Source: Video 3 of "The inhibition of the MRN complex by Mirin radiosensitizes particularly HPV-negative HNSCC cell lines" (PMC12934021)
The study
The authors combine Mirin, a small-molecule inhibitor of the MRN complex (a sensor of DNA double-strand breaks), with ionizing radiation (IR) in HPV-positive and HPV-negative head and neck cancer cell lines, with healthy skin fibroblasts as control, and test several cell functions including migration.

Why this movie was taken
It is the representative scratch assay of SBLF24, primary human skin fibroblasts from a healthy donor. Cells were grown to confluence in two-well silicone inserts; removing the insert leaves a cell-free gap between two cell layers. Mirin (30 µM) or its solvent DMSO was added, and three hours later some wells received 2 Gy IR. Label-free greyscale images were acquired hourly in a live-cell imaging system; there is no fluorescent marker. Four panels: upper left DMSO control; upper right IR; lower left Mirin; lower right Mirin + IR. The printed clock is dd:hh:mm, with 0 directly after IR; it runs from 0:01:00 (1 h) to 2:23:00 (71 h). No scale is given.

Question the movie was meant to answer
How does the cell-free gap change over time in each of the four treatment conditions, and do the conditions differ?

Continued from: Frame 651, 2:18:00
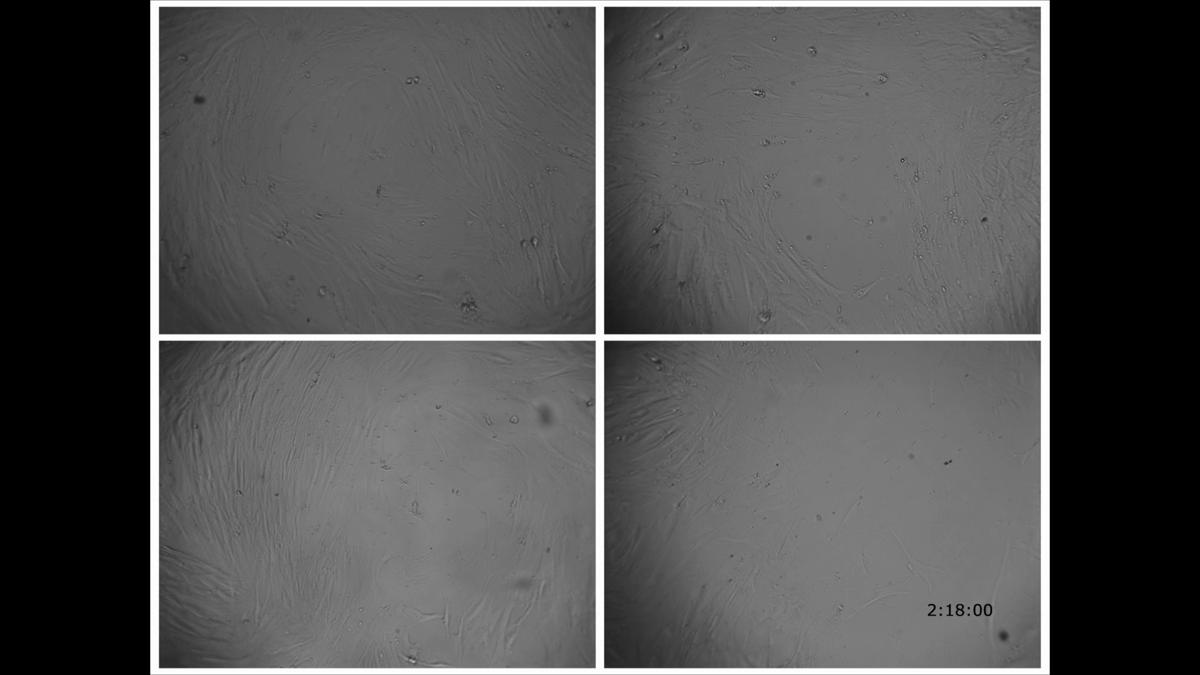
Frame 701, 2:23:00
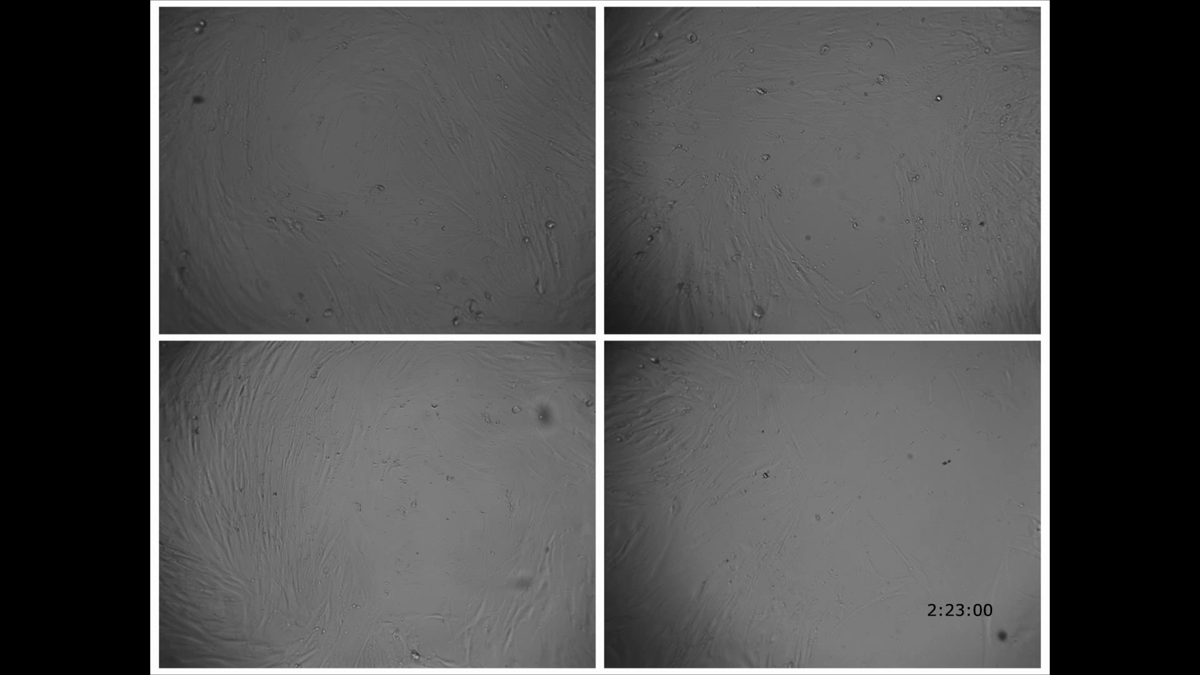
At the end of the recording, the fibroblasts have turned their gaps into partly bridged, swirling layers, and no well shows complete closure 71 h after IR. Between 2 and 71 h, the largest patch without visible cell texture shrinks from about 38 to 10% of the field in DMSO, 35 to 13% in IR and 34 to about 22% in Mirin; in Mirin + IR it stays near half, despite cells entering it. Very flat cells leave little texture, so these patches are upper limits for bare substrate, best read as an order.

In DMSO, aligned cells curl around the upper pocket, with faint flat cells inside it. Spindles probably steer along their neighbours, so some movement runs around the remaining space rather than across it. The pair at the dense margin was gone within an hour, fitting division and respreading, and new refractile bodies appear elsewhere.

In the IR well, the top bridge persists above an open pocket, and the lower cells have flattened. The refractile body at the base has now lasted 17 h, strengthening the case for debris or a dead cell. A bright body near the bridge since 70 h is ambiguous.

Mirin's fronts mostly hold. In Mirin + IR, slender cells remain forward, while a compact body persists for about three hours. Each treatment permits crawling; the combination looks least filled, but its uneven start prevents attributing that to synergy.

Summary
Dermal fibroblasts facing free space polarize, protrude, adhere and pull their bodies forward, mostly as individuals. At 1 h after IR the gaps were open but unequally populated. By 4 h edge cells were protruding in all four wells; by 5 h single cells had detached into the gap in DMSO and Mirin, and by about 7 h in IR, while Mirin + IR lagged. Cells then alternated between extension, contraction and respreading, so much activity brought little net advance. From about 17 h, cells that rounded for an hour and respread as two suggested that division was adding cells: in DMSO at 17 h, in IR at 25, 43 and 51 h, and in Mirin at 47 and 58 h. Mirin + IR had less clear candidates at 23 to 27 h. By 41 h an aligned stream had left IR's sparser margin and slender cells arched over the top of Mirin's gap. By 71 h DMSO was largely covered, with cells curling around an upper pocket, and IR was bridged across its top. Mirin kept a sparsely populated centre, and much of the Mirin + IR field stayed open. Neither 2 Gy nor Mirin abolished crawling or, very probably, division, but no well showed complete closure.

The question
The movie answers this partly. All four gaps gain cells. From 2 to 71 h, the largest patch without visible cell texture falls from about 38 to 10% of the field in DMSO, 35 to 13% in IR and 34 to about 22% in Mirin, and stays near half in Mirin + IR. The order, though not the exact values, holds at other texture cut-offs. DMSO and IR are not clearly different, so 2 Gy alone causes no obvious slowing. Mirin fills less, mainly by arching over the top while its dense front moves modestly, and Mirin + IR fills least. That order suggests slowing with Mirin, but one field per condition cannot establish it. Starting densities differ, Mirin + IR's opposite margin lies mostly outside the view, no scale is given, and flat cells leave little texture, so some apparently bare area is covered. Reduced crawling cannot be separated from fewer divisions, and synergy cannot be judged.

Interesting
First, fibroblast orientation may influence refilling. IR's sparser margin sends an inward-directed stream by 41 h, whereas much of Mirin's dense layer lies along its edge and advances little except where it arches over the top; DMSO cells curl around a pocket by 71 h. Contact guidance could redirect movement around free space. Confidence is moderate for the pattern, low for causation. Tracking nuclei on patterned substrates with preset alignment would test it.

Second, some irradiated cells very probably divide a day or two after 2 Gy: at 43 h one rounds on a retraction fibre and is replaced by two slender cells an hour later. In other human fibroblasts, mitosis falls below a quarter of control 24 h after 1.5 Gy (PMC1440780), so these may be cells that passed or recovered from the checkpoint. Mirin is reported to weaken the radiation-induced G2/M checkpoint (PMC3642328), so the Mirin + IR roundings at 23 to 27 h could be escapes. Bodies that stay refractile for many hours, like the one at IR's lower edge from 54 h, are more likely debris or dead cells. Confidence is fairly high for division after IR, low for any difference in rate. A histone reporter, a cell-cycle reporter and a death dye, with many cells counted, would test it.

Third, pioneers repeatedly lose and regain spread shape. The first DMSO cell to detach at 5 h shrank to a trace by 8 h and was a spindle again at 9 h, in nearly the same place. Adhesion stability, rather than protrusion, may limit advance. Confidence is low to moderate. Imaging paxillin and actin every minute, with and without ROCK inhibition, would test it.

